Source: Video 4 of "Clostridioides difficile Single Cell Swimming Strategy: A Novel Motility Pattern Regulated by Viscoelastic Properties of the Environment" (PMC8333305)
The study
The authors film live C. difficile, a gut bacterium with flagella all around the cell, in media of different physical properties, and track individual cells with the software YSMR to measure motility parameters such as speed, path shape and displacement.

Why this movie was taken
It provides annotated example tracks of single cells. Strain 630 Δerm is in 10% BHIS growth medium/PBS with 1.8% polyvinylpyrrolidone (PVP), a long-chain polymer that raises the matrix elasticity of the medium. Cells are between slide and cover slip, sealed under anaerobic conditions, and filmed with a 10x phase contrast objective at 30 fps. There is no fluorescent marker; the grey-scale is inverted, so bacteria look bright on dark. Circles with numbers label chosen bacteria, and a coloured line behind a labelled cell is its software track. One panel; the clock at top right runs from 0 to about 60 s. Scale bar 20 µm.

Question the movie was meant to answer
How, if at all, do individual bacteria move in this medium, and what do their paths look like over time?

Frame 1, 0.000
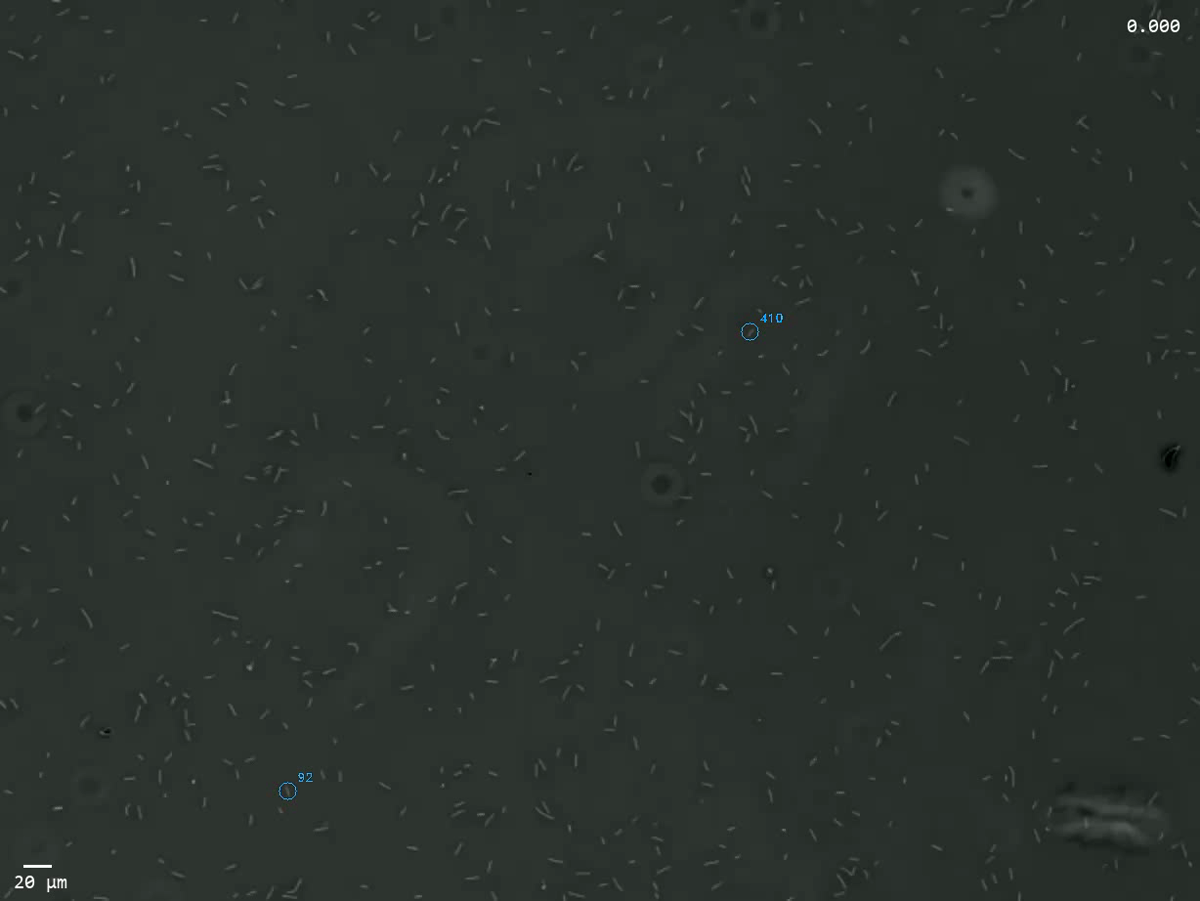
These rods are vegetative C. difficile cells, a strictly anaerobic gut bacterium, sealed away from oxygen, which would otherwise soon stop them. Each cell is expected to carry flagella all around its body. In peritrichous swimmers generally, ion-driven motors turn these helical filaments, which bundle and push the rod along its long axis; when motors reverse or the bundle comes apart, the cell stops or reorients. The thrust depends on what the filaments push against. PVP chains add elasticity to the fluid, perhaps loosely mimicking intestinal mucus, so the experiment asks whether cells here make net progress, and whether they do so in straight runs, by moving back and forth, or only by jiggling.

At time zero, several hundred cells lie dispersed across the field, mostly single rods about 5–10 µm long, with some longer or bent forms that are probably dividing cells or unseparated pairs. They point in all directions, with no obvious shared alignment that would suggest flow or crowding. Cells 410 and 92 have been picked out but have no track yet. Flagella are too thin to see in phase contrast, and one frame cannot separate swimmers from drifting, stuck or dead cells; displacement over the coming seconds must do that.

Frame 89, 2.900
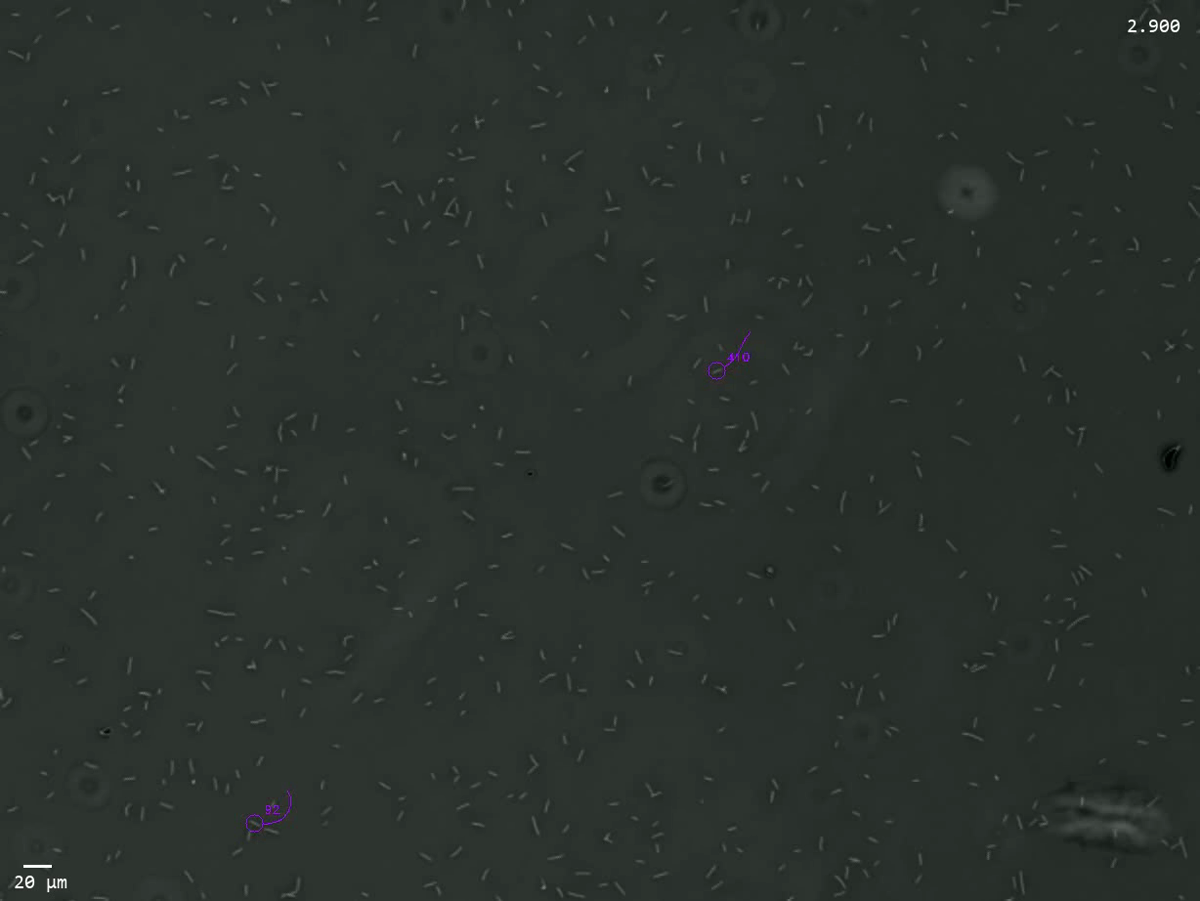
Cells 410 and 92 are swimming: both make steady forward progress, with no pause or reversal visible. Cell 410 advances about 35 µm in 2.9 s, roughly 12 µm/s, along a gently bending path, while cell 92 covers about 40 µm along a tighter arc that turns it through nearly a right angle. That is several body lengths, far more than Brownian jiggling could give rods this size. Drift is also unlikely, because each rod swings its long axis to follow its path, and some other rods barely move while many elsewhere have changed position.

Steady travel along the long axis fits flagella working together, probably as a bundle, although the filaments remain invisible. Both paths bend the same way. In other peritrichous bacteria, counter-rotation of body and bundle near a glass surface causes such curving, so wall drag may contribute here, but two short tracks cannot establish this. The nearly stationary rods may be stuck, inactive or between runs.

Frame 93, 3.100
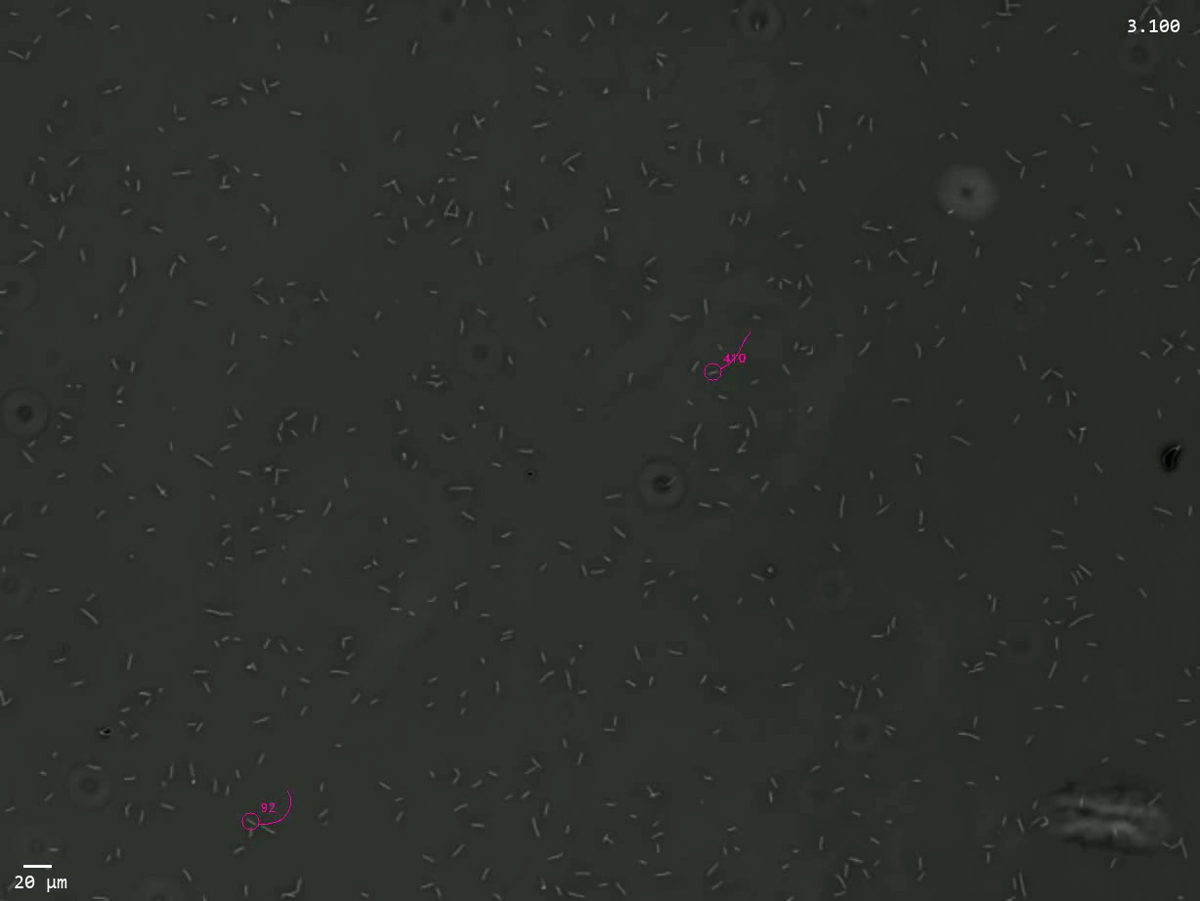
Cells 410 and 92 keep swimming without pausing or reversing, so their flagella are probably still pushing. A bacterium this small has almost no inertia: once thrust stops, fluid drag halts it almost at once, so it cannot coast through these 0.2 s. Each rod moves forward another 2–3 µm, less than a body length. That is roughly 10–15 µm/s, in line with its earlier average, although so short a step gives only a rough speed.

Both cells extend their existing paths, and cell 92's heading still fits its earlier curve, with no abrupt turn. In E. coli, a bundle turns many times in such an interval, so this step probably reflects many flagellar rotations within a continuing run. Swimming is not special to the labelled pair: more than half of the other rods also shift by over 1 µm, while about a quarter stay within 0.5 µm. Such unequal steps, which cancel across the field, argue against bulk flow carrying the cells. The interval is too short to tell whether the still rods are inactive, stuck or between runs, or how long a run lasts in PVP.

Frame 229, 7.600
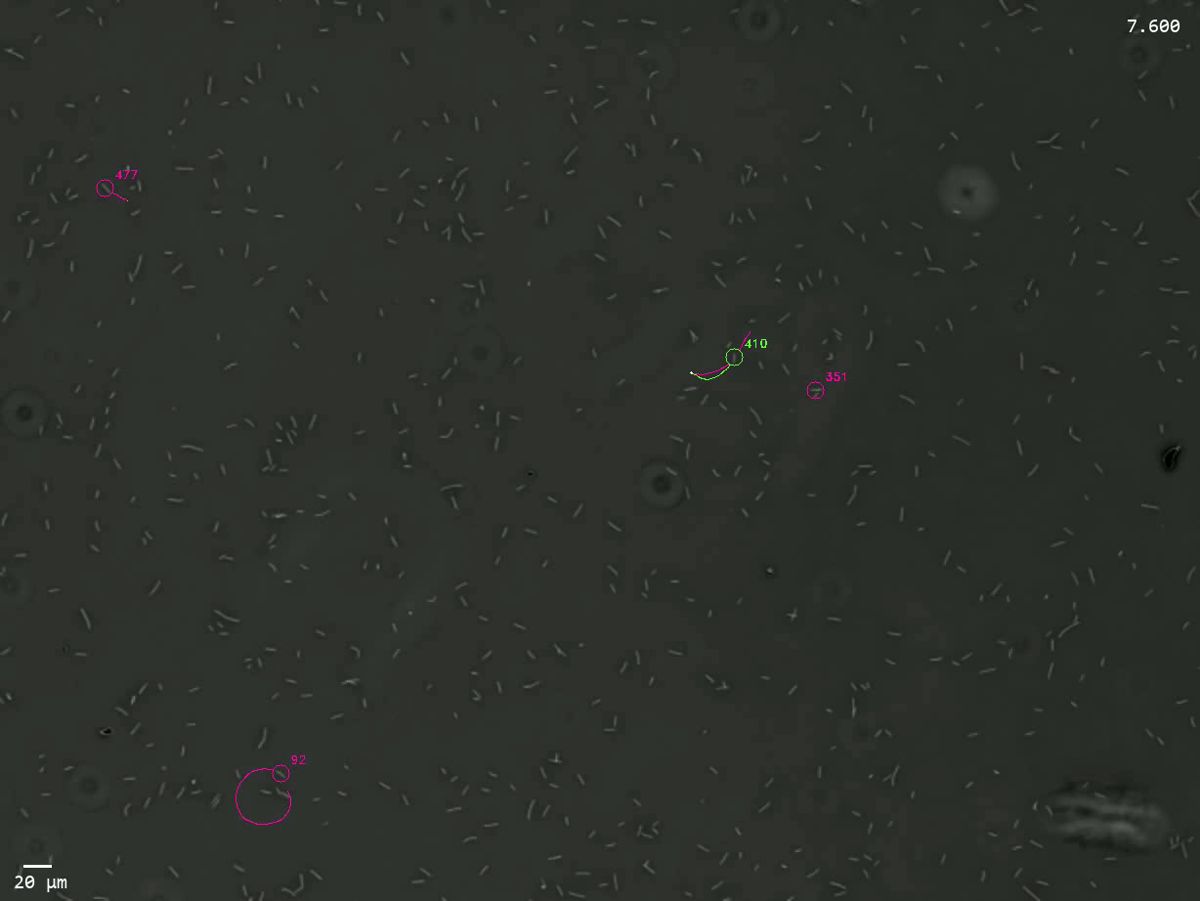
Cell 410 now reverses: it swims about 15 µm farther, nearly stops at about 4.5 s, then by 4.9 s is backing out along nearly the same path at a similar speed, roughly 12 µm/s. The rod tilts by only a few degrees as it stops, so the pole that led now trails: thrust has changed direction and the body has not turned around. Either the motors switched rotation, or the bundle re-formed at the other pole. The return bends in the opposite sense, as expected if wall-induced curving flips with motor rotation, but a bent body could also cause it.

Cell 92 keeps running without reversing at about 15 µm/s and almost closes a circle 40 µm across. Its smooth, constant curvature strengthens the case for wall-guided swimming. After some 110 µm of travel it sits only about 13 µm from its start, so both cells spend sustained thrust on little net displacement. Newly labelled cell 477 also swims about 18 µm in a nearly straight line.

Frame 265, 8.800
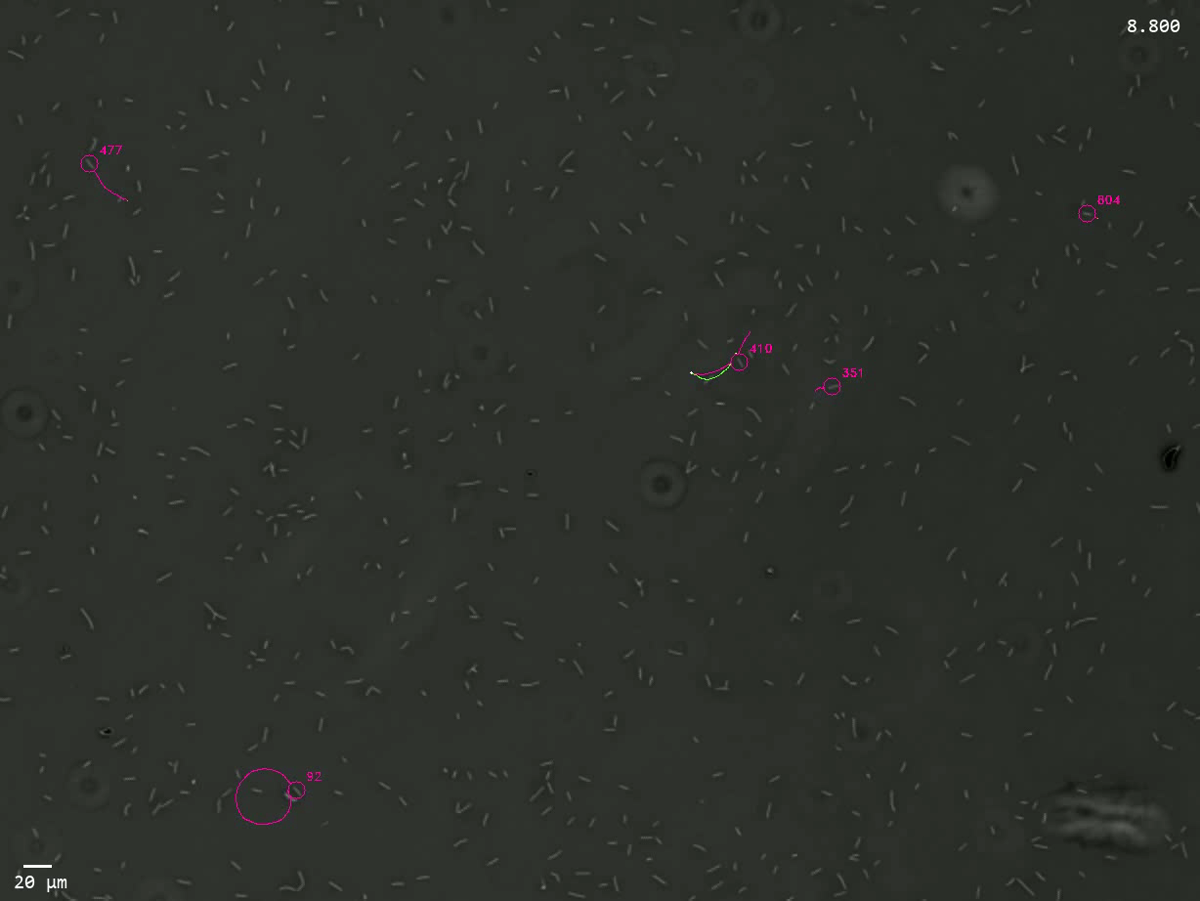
Cell 410 nearly stops again, then changes direction a second time. It creeps only about 3–4 µm until roughly 8.2 s while its rod tilts away from its previous heading, then leaves at about 10–12 µm/s, mostly backward but at an angle to its earlier track. Thrust probably collapses as motors switch or the bundle loosens, and the body swings before a bundle forms again. Because it reorients during this pause, the second switch is less like a clean retrace than the first. Brownian rotation or drag from loose filaments could cause the tilt.

Cell 92 completes roughly one lap without pausing, at about 13 µm/s, ending within some 8 µm of its start. Cell 477, straight earlier, now curves in the same sense at about 17 µm/s, adding weight to wall-guided turning. Cells 351 and 804 also travel along their long axes, at about 9 and 11 µm/s. Cells in the same medium therefore differ more in how they turn and switch than in whether they can swim.

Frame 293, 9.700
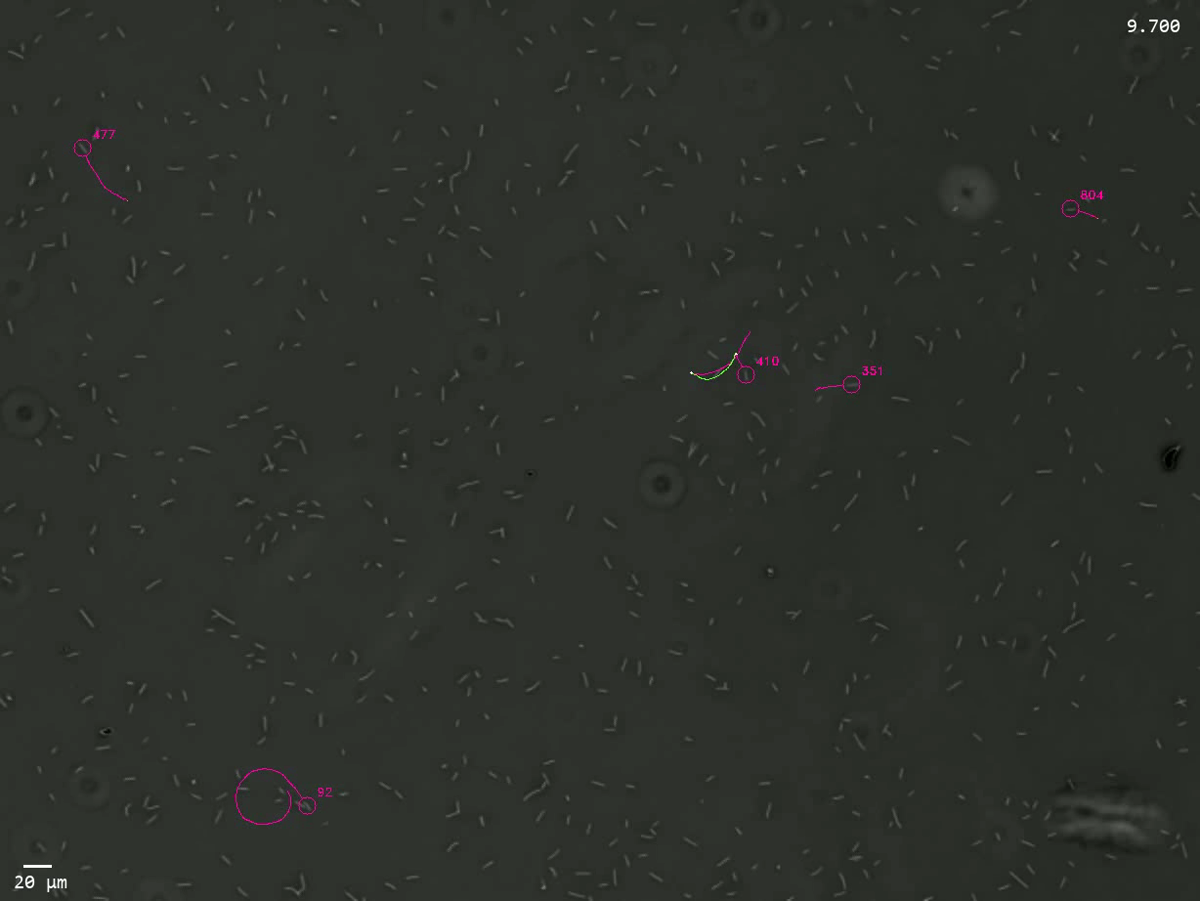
Cell 92 breaks out of its circle while still running. Instead of starting a second lap, it leaves along a much straighter line outside the old loop, covering about 12 µm at roughly 14 µm/s. As its speed barely changes, the flagella probably keep pushing and what changes is the steering. It may have moved slightly farther from the glass, weakening the wall drag that turns it, or its bundle may have shifted angle. So wall guidance, if that is the cause, does not trap the cell for good.

Cell 410 sustains its new run at about 12 µm/s, confirming that the last switch restored thrust. It now leaves both earlier arcs, so combining a switch with reorientation takes it into new territory. Cells 351 and 804 swim nearly straight at about 13–15 µm/s in roughly opposite directions, whereas 477 keeps curving at about 13 µm/s. Their differing headings again rule out a shared current.

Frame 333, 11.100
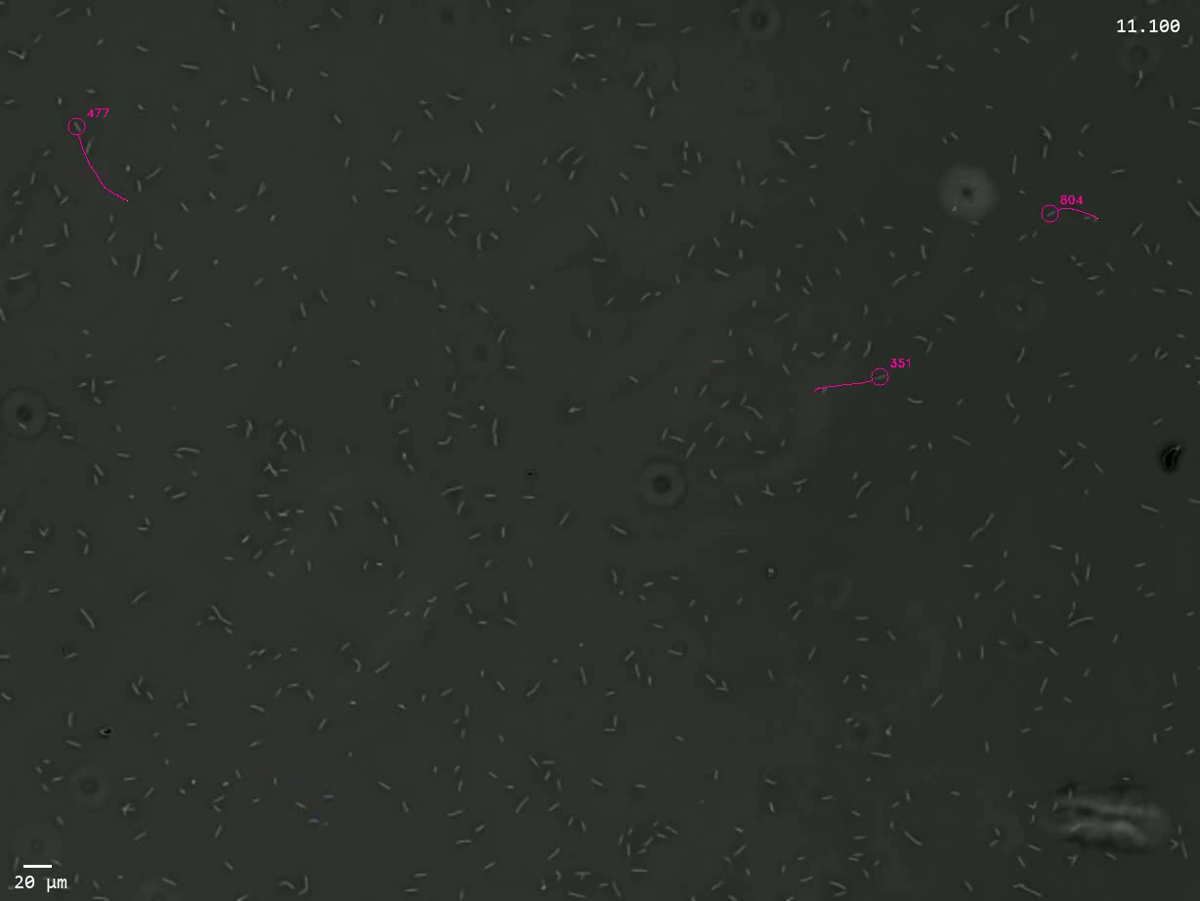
Cells 477, 351 and 804 sustain their runs with no pause or reversal, at roughly 10–14 µm/s, so their flagella are probably still pushing against the PVP medium. The steering differs. Cell 477 bends gently, in the same sense as cell 92's circle, whereas cell 804, nearly straight before, now arcs the opposite way. If walls guide the turning, opposite handedness is expected for cells swimming along the slide and along the cover slip, seen from the same side, or for cells with opposite motor rotation. A bent body or an off-axis bundle remains possible, so the shared curving noted earlier is weaker evidence for wall guidance. Cell 351 stays almost straight and so turns the most thrust into net displacement.

Cells 410 and 92 are still advancing when their tracks end together at about 10 s. Their markers then freeze because the annotation ends; 410's circle appears empty afterwards, which fits the cell swimming on.

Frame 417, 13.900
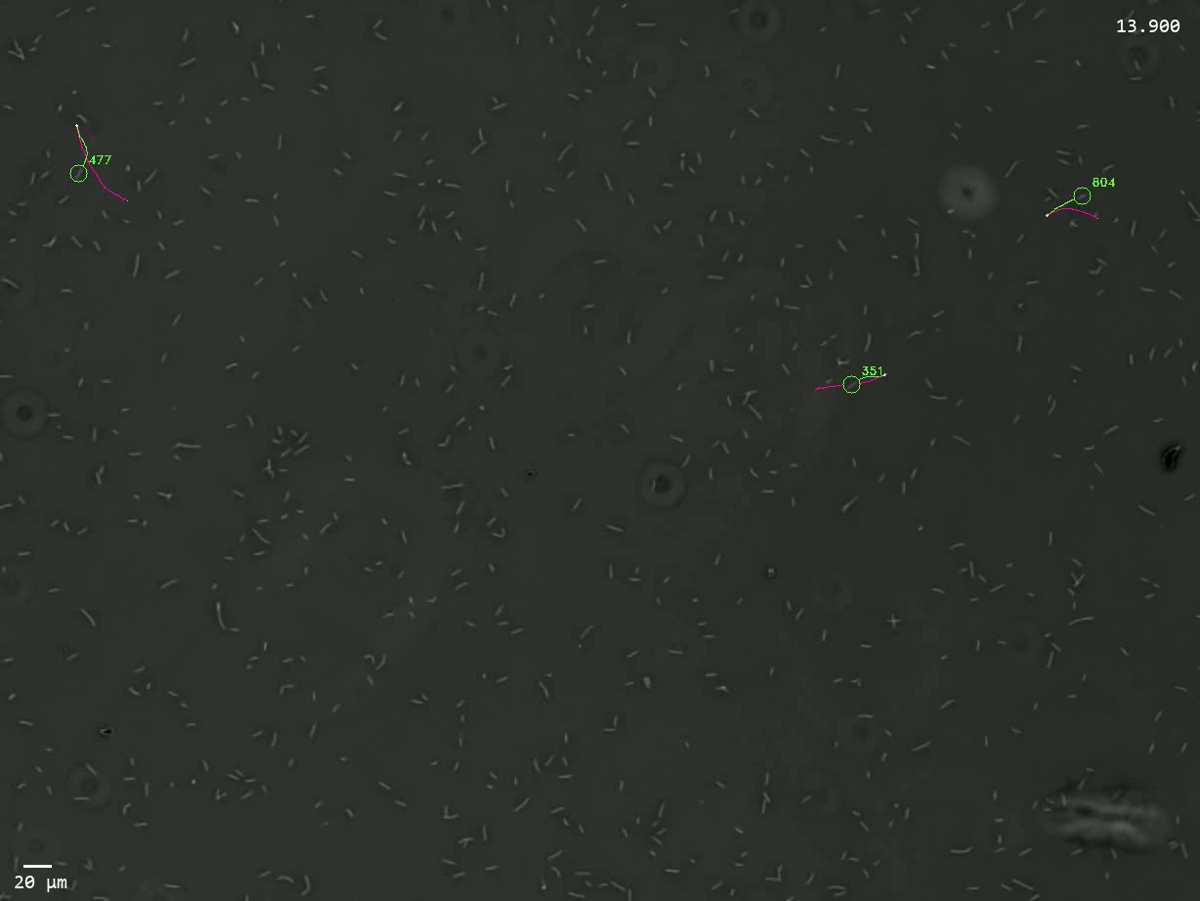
Cells 477, 804 and 351 all now reverse, so backing out is not peculiar to cell 410. Cells 804 and 351 creep only a few micrometres between 11.1 and 12.0 s before leaving in the opposite direction, and 477 is nearly still around 11.5 s. None makes a U-turn. Thrust probably falls as motors switch or the bundle loosens, then recovers: all three swim back at roughly 12–15 µm/s.

The returns differ. Cell 351 nearly retraces its straight track, cancelling much of its progress. Cell 804 leaves its old arc almost straight. Cell 477 first retraces, then curves away, turning in the same sense as before. With wall guidance, that fits a bundle re-forming at the other pole without a change in motor rotation, unlike 410's opposite-sense return, but a shift away from the glass could also alter steering.

The near-simultaneous switches need not mean a shared signal, because these are chosen examples.

